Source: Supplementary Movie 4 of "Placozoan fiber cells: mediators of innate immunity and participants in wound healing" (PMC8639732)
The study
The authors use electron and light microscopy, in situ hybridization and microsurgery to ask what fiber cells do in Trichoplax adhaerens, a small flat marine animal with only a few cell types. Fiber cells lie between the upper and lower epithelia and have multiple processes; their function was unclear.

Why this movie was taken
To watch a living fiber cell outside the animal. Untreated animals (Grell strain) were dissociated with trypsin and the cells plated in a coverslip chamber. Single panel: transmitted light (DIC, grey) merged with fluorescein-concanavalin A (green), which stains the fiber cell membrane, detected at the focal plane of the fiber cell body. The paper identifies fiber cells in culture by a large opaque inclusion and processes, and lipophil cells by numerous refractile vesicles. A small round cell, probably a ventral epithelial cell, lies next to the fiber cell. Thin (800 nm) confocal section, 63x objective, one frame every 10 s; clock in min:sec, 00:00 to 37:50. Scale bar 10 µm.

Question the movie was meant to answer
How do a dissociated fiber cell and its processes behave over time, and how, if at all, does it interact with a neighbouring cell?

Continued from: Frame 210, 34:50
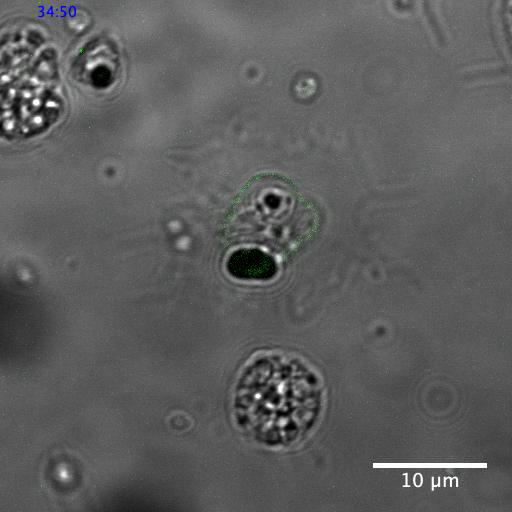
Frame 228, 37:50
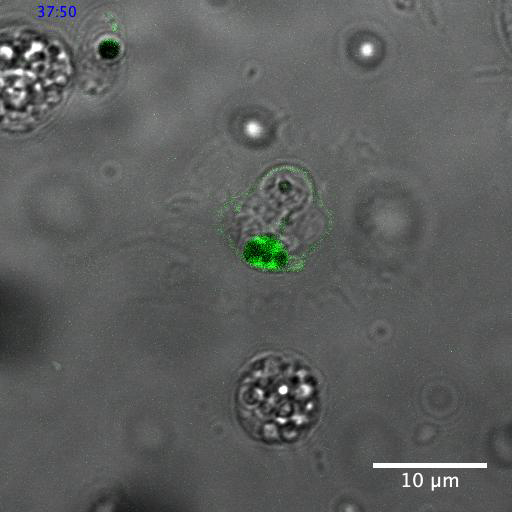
The fiber cell ends the movie still holding its neighbour, with nearly 26 minutes of cover in this plane. As the section sharpens abruptly at 35:10, the captured cell's round contour appears inside a wider stained outline that bulges past it on both flanks and spans both cells. No stained line divides them, so the catch now looks like a body within the fiber cell, consistent with engulfment, although closure above and below remains unproven. The inclusion regains label at the same moment, as does the possible second fiber cell's inclusion, so refocusing explains it better than delivery.

The notch beside the clear lobe returns by 36:10, and granule and inclusion remain about 6 µm apart. Junction stain reappears at 35:10 and fades to a thin streak; it may be folded membrane or vesicles. No fusion or breakdown is evident; the granule's paling, sudden at 35:10, fits focus. Any digestion would take longer than this recording.

Transient stained flecks, one at a strand's end at 35:50, suggest processes still exploring. By 37:50 the fiber cell has a ragged flank and a short stained fold beside the inclusion. The possible second fiber cell spreads against the vesicle-packed cell without visible capture.

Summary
A Trichoplax fiber cell extends mobile, probably actin-driven processes that repeatedly test a neighbour, and here it ends by wrapping and keeping one. From the start its surface remodelled at the pole beside a small round cell, and at 01:40 a process reached briefly over that neighbour. Processes returned from 03:10 and embraced it from two sides at 04:20, then withdrew, with one last touch at 05:10 and a gap by 05:50. The body rolled and changed shape, swinging its inclusion around the flank, until long processes returned at 10:20-11:00.

One curved over the neighbour by 11:20, and at 12:00 concanavalin A, marking the fiber cell's membrane, ringed it completely. At 13:00-13:30 the wrap showed separate inner and outer contours. The pair then turned together, and the outer cover persisted to 37:50, nearly 26 minutes, while the stained line between captured cell and body faded at about 21:00-24:00. The captured cell kept its dark granule, without visible lysis or fusion with the inclusion. Meanwhile the fiber cell kept reshaping: a clear lobe moved along its flank, mostly by 26:50, and transient strands suggested continued probing.

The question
The fiber cell repeatedly extends and retracts processes, and it interacts with its neighbour by touching it, releasing it and finally enclosing it, most simply by phagocytosis. The movie answers clearly for process behaviour (01:40, 02:20, 03:10-05:10, 10:20-11:00) and for lasting capture in this plane (12:00, then 20:40, 25:10 and 37:50). Closure in the plane took under a minute. The movie answers only partly for complete engulfment: at 35:10 the catch looks like a body inside one common outline, but a single 800 nm section cannot show closure above and below, or separate a sealed phagosome from a deep cup. Digestion is not shown. Other work describes fiber cells as capable of phagocytosis (PMC8864292). This is one cell pair, dissociated with trypsin, so how often this happens, and whether it happens within the animal, remain open.

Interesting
First, the fiber cell released at least two embraces before holding the last. Adhesion or recognition may need to cross a threshold, or the neighbour may have changed. The sequence is clear, the cause a guess. Volumetric imaging with an actin reporter, viability dye and phosphatidylserine probe, offering live and damaged cells, would test this.

Second, the inclusion's matrix was bright from the first frame, although concanavalin A should not cross intact membrane. The inclusion may be an endocytic or phagocytic compartment, be open to the medium, or be autofluorescent, since no unstained cell is shown. Several later changes tracked focus or orientation, so none shows delivery. Unstained controls, pulse-chase with two lectin colours and electron microscopy of the same cell would separate these.

Third, the stain lining the captured cell on its inner side faded while the outer rim stayed, and it did not return when the section refocused. The lining may have been retrieved, or the pocket may have sealed and acidified, which would dim fluorescein; tilt is not excluded. The captured cell itself showed no breakdown, so digestion may be slow. Confidence is moderate for the fading and low for the cause. Three-dimensional imaging with a pH-insensitive lectin dye, a membrane-impermeant quencher and a lysosomal dye would distinguish them.

